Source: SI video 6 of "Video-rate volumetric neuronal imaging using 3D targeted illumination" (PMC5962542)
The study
The authors build a widefield microscope that sweeps its focus through a volume within one camera exposure, while a digital micromirror device lights only places chosen beforehand as in-focus sample structure (targeted illumination, TI). They test it on mouse brain slices and on calcium imaging in living mice.

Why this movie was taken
It is the video-rate functional recording. The striatum of an awake, head-fixed adult female C57BL/6 mouse is viewed through an implanted window. Neurons express GCaMP6f from an injected AAV9-Syn virus (greyscale, brighter when calcium rises). Left, labelled TI: raw video. Right, labelled Deconvolved TI: the same frames after computational deblurring, frame by frame. Each image collapses a volume of about 500 × 500 × 100 µm into one plane, using 20 illumination patterns. Recorded at 30 Hz for 90 s; the printed clock runs from 0 to 89 s. The file has 2700 frames. No scale bar is visible.

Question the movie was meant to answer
Can neuronal calcium signals be followed through this volume at video rate, and how do the raw and deconvolved views compare?

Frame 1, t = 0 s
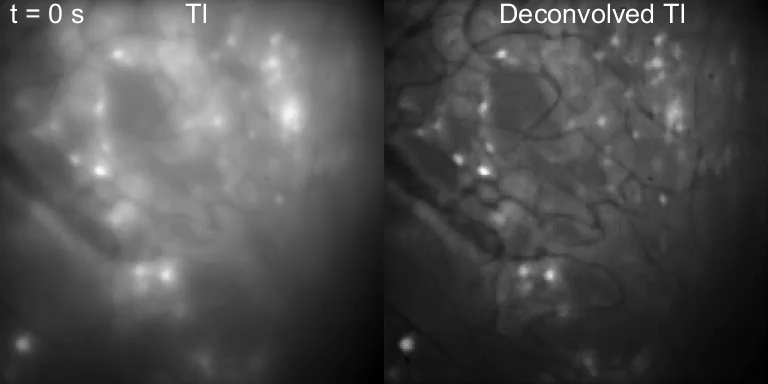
The striatum collects glutamatergic input from cortex and thalamus, tuned by dopamine, and helps select and invigorate movement. In rodents about 95% of its neurons are GABAergic spiny projection neurons, with interneurons making up the rest. Spiny neurons rest strongly hyperpolarised and fire sparsely, usually when many inputs converge. Spikes open voltage-gated calcium channels, and GCaMP6f brightens as it binds the incoming calcium, then dims over a few hundred milliseconds as pumps and buffers clear it. The synapsin promoter restricts the sensor to neurons but does not separate their types. The recording asks which cells signal, and when, through 100 µm of depth in an awake animal.

At the start, a scattered minority of compact sources, about the size expected of somata, stand out from dimmer tissue, some alone and some clustered. They could be neurons with raised calcium or simply cells with more sensor; one frame cannot tell. The diffuse glow probably mixes neuropil, weakly lit cells and out-of-focus light. Blood vessels thread through it as dark branching lines, because blood carries no sensor and haemoglobin absorbs light; deconvolution resolves them far better. The larger dark patches may be unlabelled axon bundles or poorly expressing tissue.

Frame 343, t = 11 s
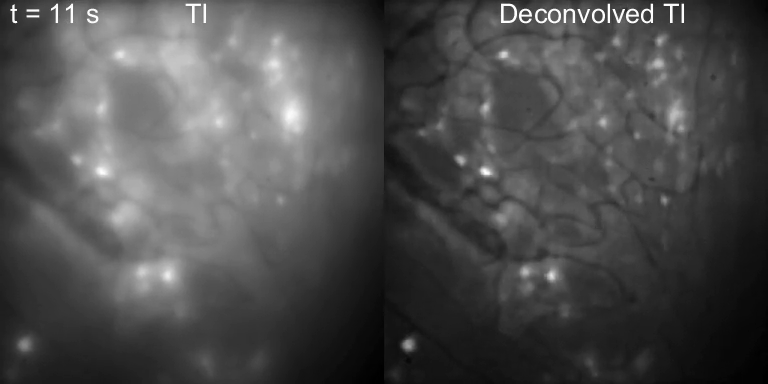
Most of the labelled striatal neurons hold a steady signal over these 11 s, while a few change calcium on their own. The small source beside the brightest soma, along the edge of the large dark patch, fades smoothly from the start, reaches its low just before 8 s, recovers within about half a second and is fading again by 11 s. Its bright neighbour barely changes and the tissue shifts by only about 2 µm, so motion is a poor explanation. A fast rise and slow fall is the usual shape of a calcium transient. This fall has a time constant of about 4 s, far slower than GCaMP6f normally allows, so firing probably tails off gradually or this cell clears calcium slowly. A faint source just above the modest neuron to the right of the patch begins to brighten from about 7 s and more than doubles its contrast by 11 s.

The brightest somata stay level throughout, which suggests abundant sensor or persistently high calcium, whether from steady firing or poor health. Brightness alone is therefore a poor guide to activity here.

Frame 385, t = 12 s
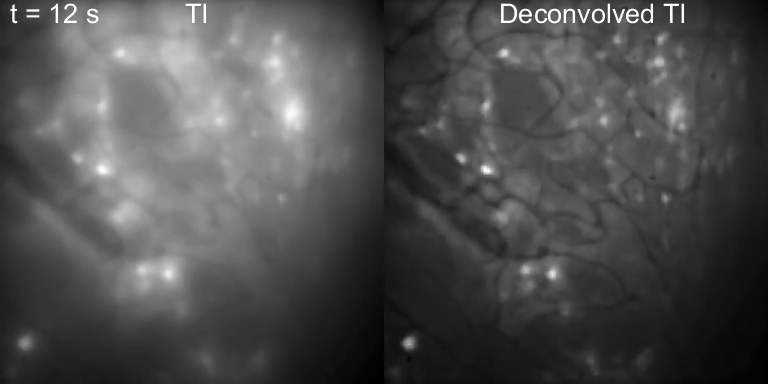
One faint striatal source keeps gaining calcium through this second, while the small source beside the brightest soma keeps losing it and the other labelled somata stay level. The riser, just above the modest neuron to the right of the large dark patch, gains about a fifth more contrast and is now about three times as distinct from its surroundings as at the start. Its slow climb suggests firing that builds up over seconds rather than one strong burst.

The small source continues the smooth decline that followed its peak near 9 s and has lost nearly half of its contrast by now. A decline this even fits slow calcium clearance or gradually waning firing better than renewed spiking. The opposite course of two cells only about 150 µm apart argues against a change shared by the tissue.

Somata and vessels shift together by about 2 µm, which points to the brain moving slightly, probably from breathing or a change in posture, rather than to neuronal activity.

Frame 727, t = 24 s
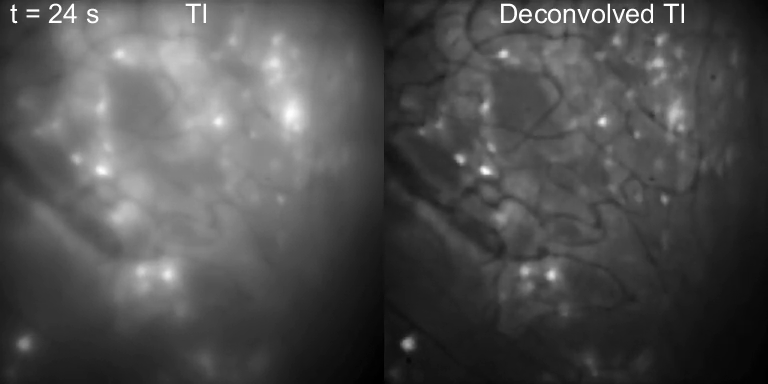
Several striatal neurons raise their calcium separately in these 11 s. The neuron to the right of the large dark patch takes a small step at 15 s, then climbs from 19.7 s to nearly its full level by 21 s, about 1.7 times its earlier contrast, and holds it to 24 s. The rise is as strong in the raw view, so deblurring did not create it. The small source beside the brightest soma recovers within a second of 13 s, rises again near 16 s, fades by 23 s and rises once more at 24 s. A weak source in the right-hand group of bright cells jumps at 14 and 19.5 s and fades over several seconds after each.

The tissue drifts by about 3 to 4 µm by 14.3 s and then snaps back, probably with a body movement. The later rises occur while it is nearly still, and steady neighbours do not brighten, so motion does not explain them. Rapid rises followed by slow falls suggest repeated bursts. The step-like neuron holds its level instead, as continued firing would, whether in a spiny neuron driven by converging input or in an interneuron.

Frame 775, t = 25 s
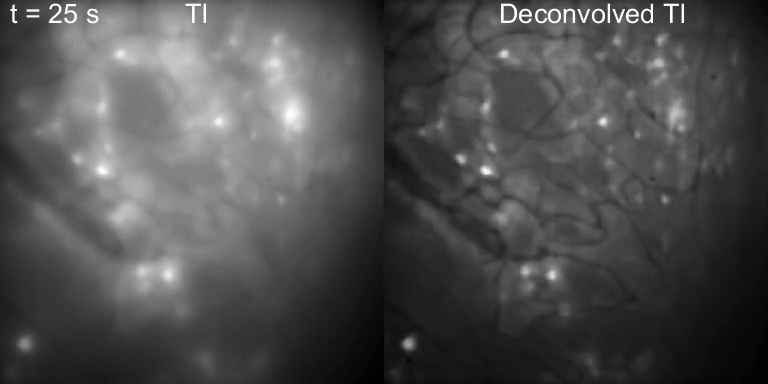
The active striatal neuron to the right of the large dark patch keeps its calcium high through this interval, now about six seconds after its rise began. Even the slowest falls seen so far here would have halved the signal within about three seconds. A level plateau therefore points to calcium still entering, probably through repeated spiking, rather than to sluggish clearance of one burst.

The small source beside the brightest soma brightens a little more near 25 s, completing the recovery that began at 24 s, and then starts to fade. It has now cycled several times between low and high signal, each time rising faster than it falls. The weak source in the right-hand group of bright cells is still settling from its 19.5 s transient. No other labelled neuron clearly changes, so activity remains confined to a few cells that follow separate courses. Somata and vessels move together by only about 1 µm, probably slight brain motion.

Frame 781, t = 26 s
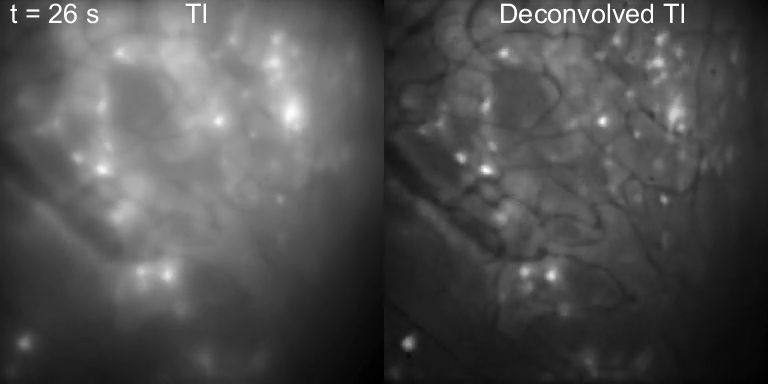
The striatal population does not visibly change its activity in this fraction of a second. The neuron to the right of the large dark patch still holds its raised calcium in both views, about six seconds after its rise, consistent with calcium still entering, probably from continued spiking.

The small source beside the brightest soma looks slightly softer but remains distinct. The clustered somata beyond the long dark vessel soften too, as do the vessels, and the tissue around the brightest soma shifts by about 1 µm. A change shared by separate cells and by vessels that carry no sensor fits slight brain motion better than a coordinated fall in calcium, so this dimming is weak evidence that any cell is falling silent. Brief, weak spiking in the steadily bright cells could still be hidden beneath their high baseline.

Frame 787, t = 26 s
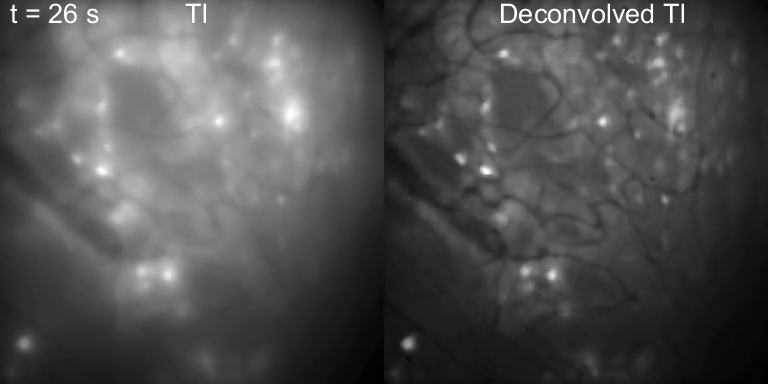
The brain settles slightly within the focal volume in this fraction of a second, while the labelled striatal neurons show no clear change in activity. The clustered somata beyond the long dark vessel regain sharp, separate outlines, and a curling capillary in the tissue above them becomes easier to trace even in the raw view. Blood carries no sensor, so a calcium rise inside cells is a poor explanation for vessels and somata sharpening together. This supports the earlier reading that the cluster's softening came from movement rather than falling calcium. The tissue around the brightest soma shifts back by about 1 µm and the cluster by a little less, in different directions, so the tissue may be flexing slightly, perhaps with breathing or a change in posture.

The neuron to the right of the large dark patch keeps its raised calcium, consistent with continued spiking, although this interval is too short to be a strong new test.

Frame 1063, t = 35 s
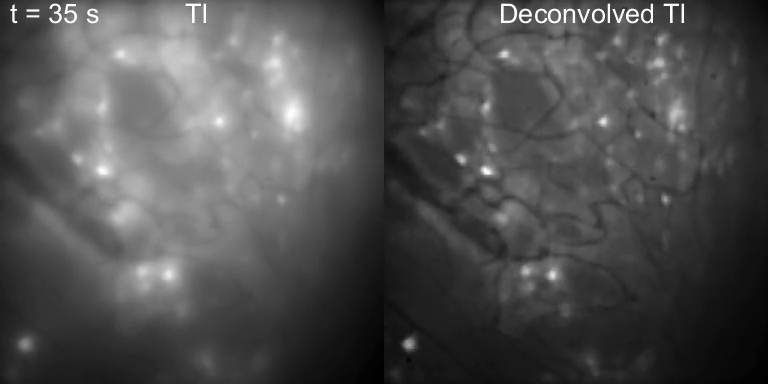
A second striatal neuron enters a lasting high-calcium state during these nine seconds. The small isolated soma near the branching capillaries brightens by about a quarter between 26 and 28 s and then holds. A weaker source in the right-hand group of bright cells also rises from about 28.5 s. The neuron to the right of the large dark patch stays raised, about 15 s after its own rise, with a slow loss of about 5% that is little more than the steady bright cells show.

These step-like cells contrast with the small source beside the brightest soma, which loses about half its contrast by 34 s and then climbs again from 35 s. Neighbouring neurons evidently follow different courses. Spiny neurons in awake mice fire at only about 0.1 per second on average (PMC9947004), so a plateau this long would be unusual for one; sustained firing in another cell type, or a lasting shift in resting calcium, remains possible. The tissue makes one brief shift of about 2 µm near 32 s, but the cell changes do not follow it.

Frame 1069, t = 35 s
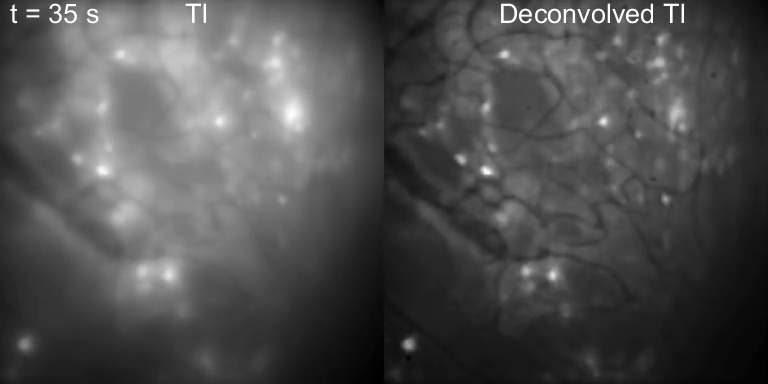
The small source beside the brightest soma gains a little more signal in this fraction of a second, continuing the recovery that began near 35 s, while the other labelled neurons hold steady. Both views show the increase, and its bright neighbour does not share it, so more calcium entry is the likelier cause, although the step is small. The neuron to the right of the large dark patch keeps its raised calcium.

The right-hand soma of the cluster beyond the long dark vessel looks very slightly softer in the raw view, but this is too small to count as falling calcium, and somata and vessels hold position to within about 1 µm. GCaMP6f rises quickly but decays more slowly, so an interval this short could reveal a strong new burst more readily than a cell falling silent. No such burst spreads through the labelled neurons. The steady signals say little about whether the bright cells are still spiking or simply have a high baseline.

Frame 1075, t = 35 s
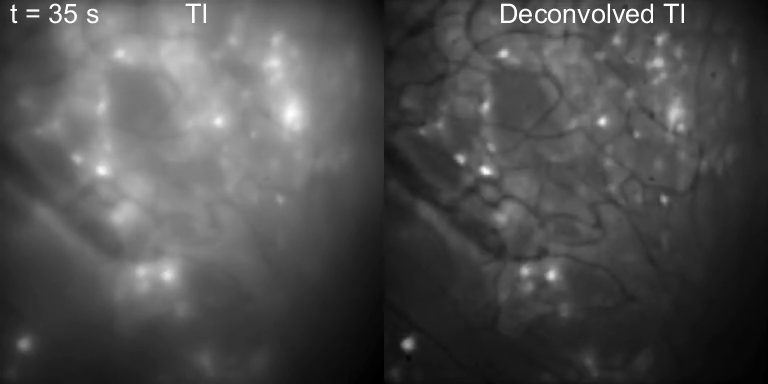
Slight brain motion probably accounts for what changes in this fraction of a second, and no striatal neuron clearly starts or stops signalling. Somata and vessels shift together by about 1 to 1.5 µm, including the brightest soma, the soma above the large dark patch and the cluster beyond the long dark vessel, so the tissue moves nearly as a block.

The small source beside the brightest soma, on the side of the dark patch, loses contrast in the raw view but hardly changes after deconvolution. A small blur during movement would weaken a faint, closely surrounded source in this way. Falling calcium is less likely, because this cell has so far dimmed smoothly over seconds rather than within a fraction of one.

The neuron to the right of the patch keeps its raised calcium despite the movement, so its long elevation is unlikely to be a product of position alone.

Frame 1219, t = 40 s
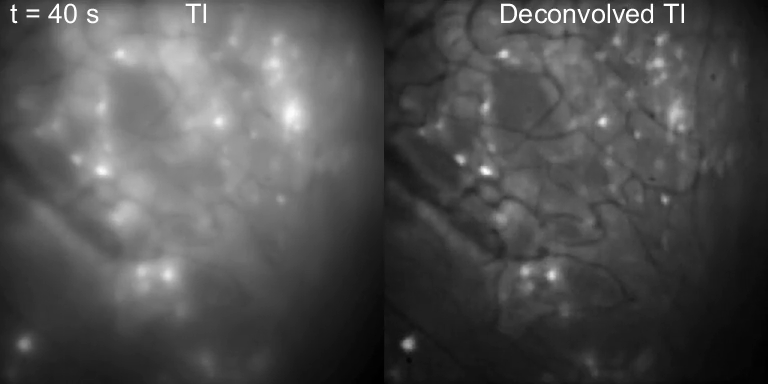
A previously silent striatal cell switches on near the end of these five seconds. A source enclosed by the curling capillary is indistinguishable from its surroundings until 39.5 s, then brightens within about half a second and stays bright to 40 s. Both views show it. A tissue shift of about 1 µm occurs near 40 s, but the rise starts before it and no neighbour brightens with it, so calcium entering during a burst is the best reading.

The small source beside the brightest soma, on the side of the dark patch, brightens a little to 38 s and then fades by about a fifth, another of its slow cycles. Its neighbours stay level, which favours changes in this cell's calcium over focus. The neuron to the right of the large dark patch still holds high calcium in both views, about 20 s after its rise, so calcium entry probably continues or its resting level has settled higher. The small isolated soma near the branching capillaries also keeps its raised signal. Most other labelled cells remain quiet or steady.

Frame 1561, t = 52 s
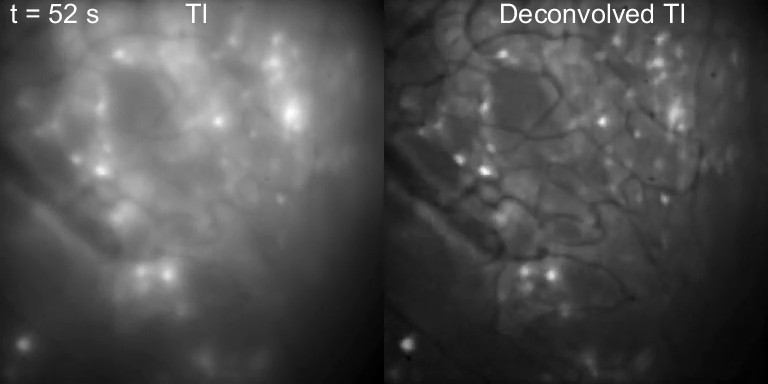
Several striatal neurons become active over these 12 s, each with its own time course. Near 43 s a faint cell between the large dark patch and the neuron to its right brightens within about half a second and then fades over roughly ten seconds. At almost the same moment a cell on the upper edge of the patch switches on, holds for about four seconds and returns to background by 49 s. A weak source in the right-hand group of bright cells jumps at 45 s, and another steps up at 46 s and stays raised. The cell enclosed by the curling capillary keeps most of the signal it gained at 40 s.

The small source beside the brightest soma sits low until 46 s, recovers at 47 s and again near 52 s. The neuron to the right of the patch remains bright about 32 s after its rise. Somata shift by about 1 to 2 µm at times, but motion moves all cells alike, whereas these start and stop separately. Transients that fade, plateaus that end and steps that persist suggest differing firing patterns, or differing calcium clearance, among neighbours.

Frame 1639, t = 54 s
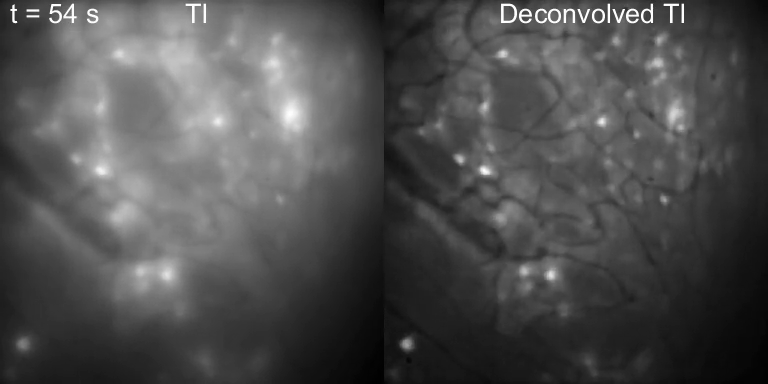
No striatal neuron clearly starts a new active phase in these two seconds, but several remain in phases begun earlier. The cell enclosed by the curling capillary is still well above background about 14 s after it switched on, with slightly less contrast than at 52 s. The small source beside the brightest soma fades by about an eighth, continuing its pattern of quick recoveries and slow declines.

The neuron to the right of the large dark patch still holds raised calcium about 34 s after its rise. It looks slightly softer by 54 s, but so does the small isolated soma below it near the branching capillaries, while somata and vessels shift by only about 1 µm. A slight focus change shared by separate cells is therefore likelier than falling calcium, although a small drop in firing cannot be excluded. Strong new bursts would show within this interval, so their absence here is a real pause rather than a gap in observation. Single spikes could still be too weak to see.

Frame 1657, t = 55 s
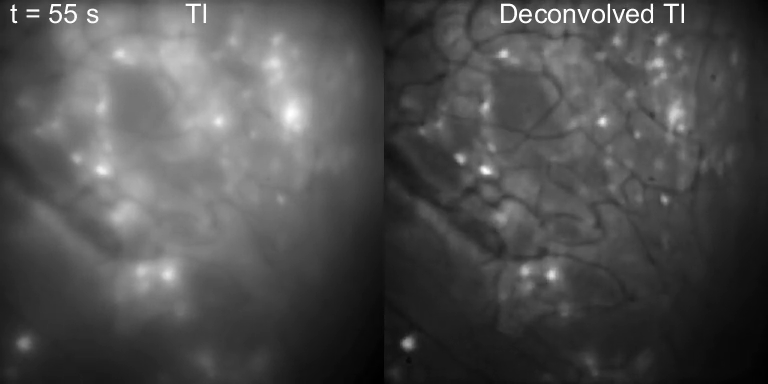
The striatal population does not visibly change its activity in this second. The neuron to the right of the large dark patch still holds raised calcium in both views, about 35 s after its rise, and does not continue the slight softening seen at 54 s. That supports a small focus change over falling firing. The small source beside the brightest soma also stays distinct.

The paired somata beyond the long dark vessel shift by about 1 to 2 µm, as does the isolated bright soma in the dim tissue below them, while keeping much the same brightness. Slight brain motion, perhaps with breathing or posture, is the simplest explanation. The small soma near the branching capillaries remains a little soft in the raw view but is still clear after deconvolution, so it gives no good evidence of falling silent. No strong burst appears, though single spikes could still be hidden.

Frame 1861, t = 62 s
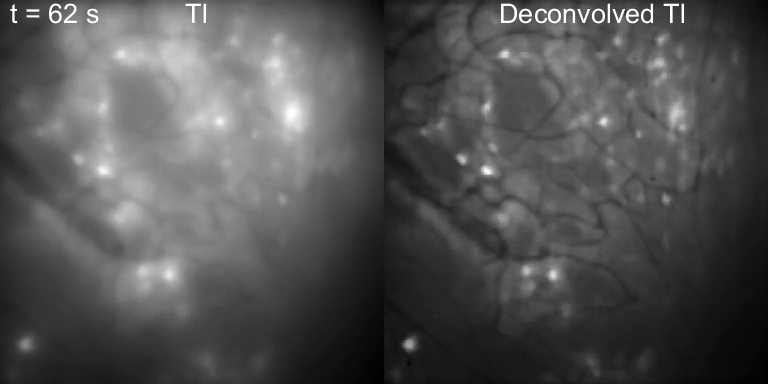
Two striatal neurons fire strongly within half a second of each other near the end of these seven seconds. From about 61.3 s a cell beside the bright soma above the large dark patch, and the faint cell between the patch and the neuron to its right, both brighten severalfold within half a second. They were silent or fading beforehand, and the steady cells around them do not follow. Shared cortical or thalamic input could have recruited both, but one coincidence does not show this. Meanwhile the cell enclosed by the curling capillary loses its calcium from about 56 s and is back to background by 61 s, ending a phase of some 20 s.

At 62 s the whole raw field brightens by about 3%, including the dark patch and the long dark vessel. Blood carries no sensor, so scattered or refocused light during the accompanying brain movement of about 1 µm explains this better than active neuropil. The neuron to the right of the patch stays bright about 42 s after its rise, and the small source beside the brightest soma dips near 59 s and recovers.

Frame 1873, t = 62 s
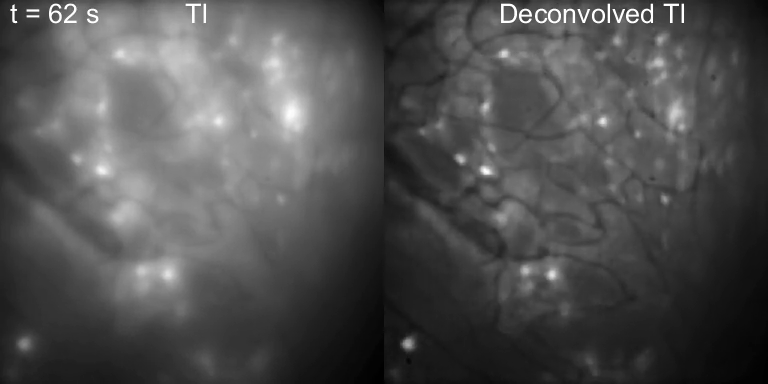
The cell beside the bright soma above the large dark patch is already losing its calcium in this fraction of a second, about one second after its burst began. Its contrast falls by about a third, the rapid decay expected of GCaMP6f after a brief burst, whereas the other newly active cell, between the patch and the neuron to its right, hardly dims. The same sensor thus reports a fast fall in one cell and a sustained signal in another, so the difference must lie in their firing or calcium handling. Two dim sources at the margin beyond the right-hand group of bright cells gain signal, although part of this coincides with movement.

Somata and vessels shift together by about 1 to 1.5 µm, mostly early, and then hold position, so the tissue slides nearly as a block. The faint glow over the whole field vanishes during the shift. Loss within about 0.2 s is faster than GCaMP6f usually decays, which supports an optical cause. The neuron to the right of the patch and the small source beside the brightest soma keep their signal.

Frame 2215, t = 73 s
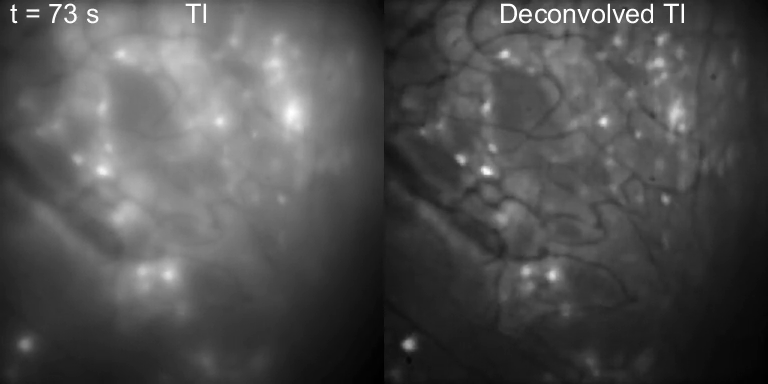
The striatal cell on the upper edge of the large dark patch switches on again in these 11 s and this time stays on. It climbs from background between 64.5 and 66 s, reaches nearly twice the level of its 43 s episode and holds it to 73 s, apart from momentary dips when the tissue moves. The two cells that fired at 61 s fall silent at very different rates: the one above the patch is back to background by about 65 s, while the one between the patch and the neuron to its right fades over more than ten seconds. Slow fading probably reflects waning firing or slow calcium clearance in that cell, since the sensor can fall faster in its neighbour.

The small source beside the brightest soma peaks near 67 s, sinks to 71 s and then gains more than half its contrast again by 73 s, while the cell enclosed by the curling capillary begins a second, weaker rise. Brief tissue shifts of about 1 to 2 µm do not match these courses. The neuron to the right of the patch remains bright about 53 s after its rise.

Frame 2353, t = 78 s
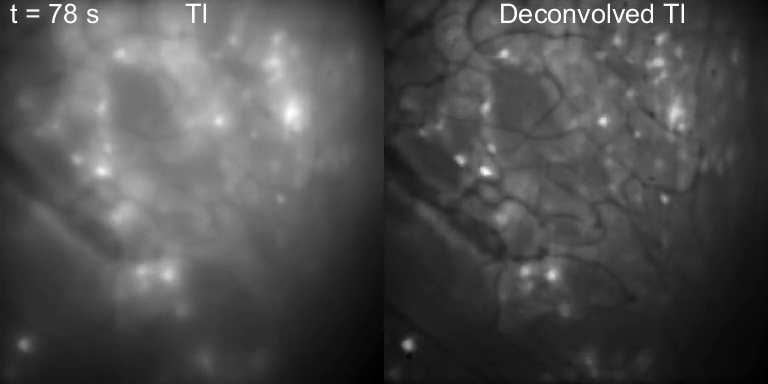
The striatal cells that became active by 73 s mostly hold their calcium through these five seconds. The cell enclosed by the curling capillary finishes its second rise near 74.5 s, at about half its first amplitude, and then stays level. The small source beside the brightest soma remains high after its recovery, without the slow decline that followed earlier peaks, so its firing may now be more continuous. The cell on the upper edge of the large dark patch also keeps its raised signal, as does the neuron to the right of the patch, about 58 s after its rise.

By 78 s several widely separated cells, including the patch-edge cell and the isolated soma beyond the cluster, look slightly softer, while somata and vessels shift by about 1 µm. Cells softening together during movement point to a small focus change rather than a shared fall in firing, as with the cluster at 26 s. Sustained plateaus like these could reflect steady firing or a higher resting calcium; the signal alone cannot separate them.

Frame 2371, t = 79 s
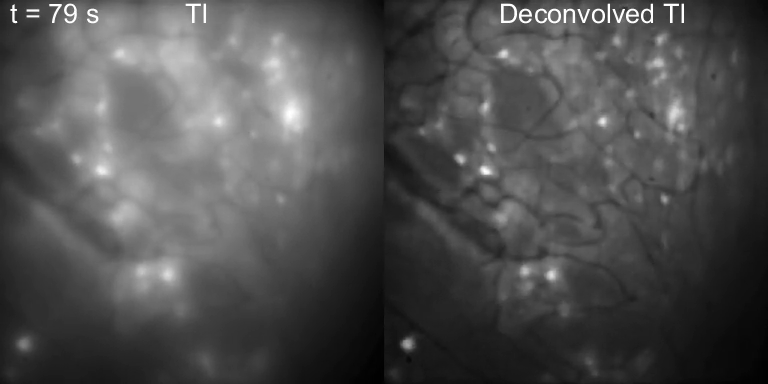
The brain makes a small, partly reversed movement in this fraction of a second, while no labelled striatal neuron clearly starts or stops signalling. The brightest soma, the small source beside it and the clustered somata beyond the long dark vessel move together by about 1 µm early on, then all drift most of the way back. A brief push that relaxes would suit breathing or a small postural movement, but neither is measured.

The isolated soma beyond the cluster and the cell on the upper edge of the large dark patch regain some contrast as the tissue returns, and the neuron to the right of the patch does not dim further. Signals recovering together with position favour a focus change as the cause of the softening at 78 s. Because some cells here lose calcium only over several seconds, an interval this short could not show that one had just stopped firing. The large, diffuse source between the brightest soma and the cluster also holds its level, so no local calcium rise is evident there.

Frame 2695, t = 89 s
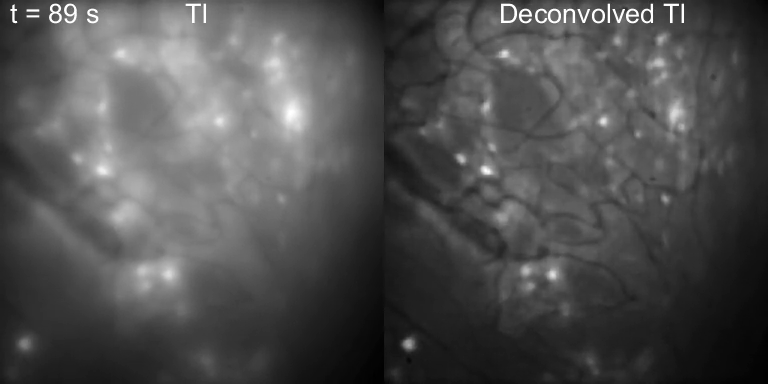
The striatal population ends the recording with cells still switching on and off. The faint cell between the large dark patch and the neuron to its right fires again at 84 s, rising within about half a second and losing about half its signal by 89 s, its third such transient. The dim lower soma of the cluster beyond the long dark vessel brightens by about half from 83 s, while the cell enclosed by the curling capillary returns to background. Weak sources in and beyond the right-hand group of bright cells rise near 84 and 88 s. The cell on the patch's upper edge, the small source beside the brightest soma and the neuron to the right of the patch, now about 69 s after its rise, all keep raised signals.

The tissue shifts by about 1 to 2 µm at times, but steady somata do not share these changes. Overall, most bright somata barely changed, while a minority of mostly fainter cells produced transients, plateaus and lasting steps at different times. This fits sparse, largely independent activity, although weak spiking would still be missed.

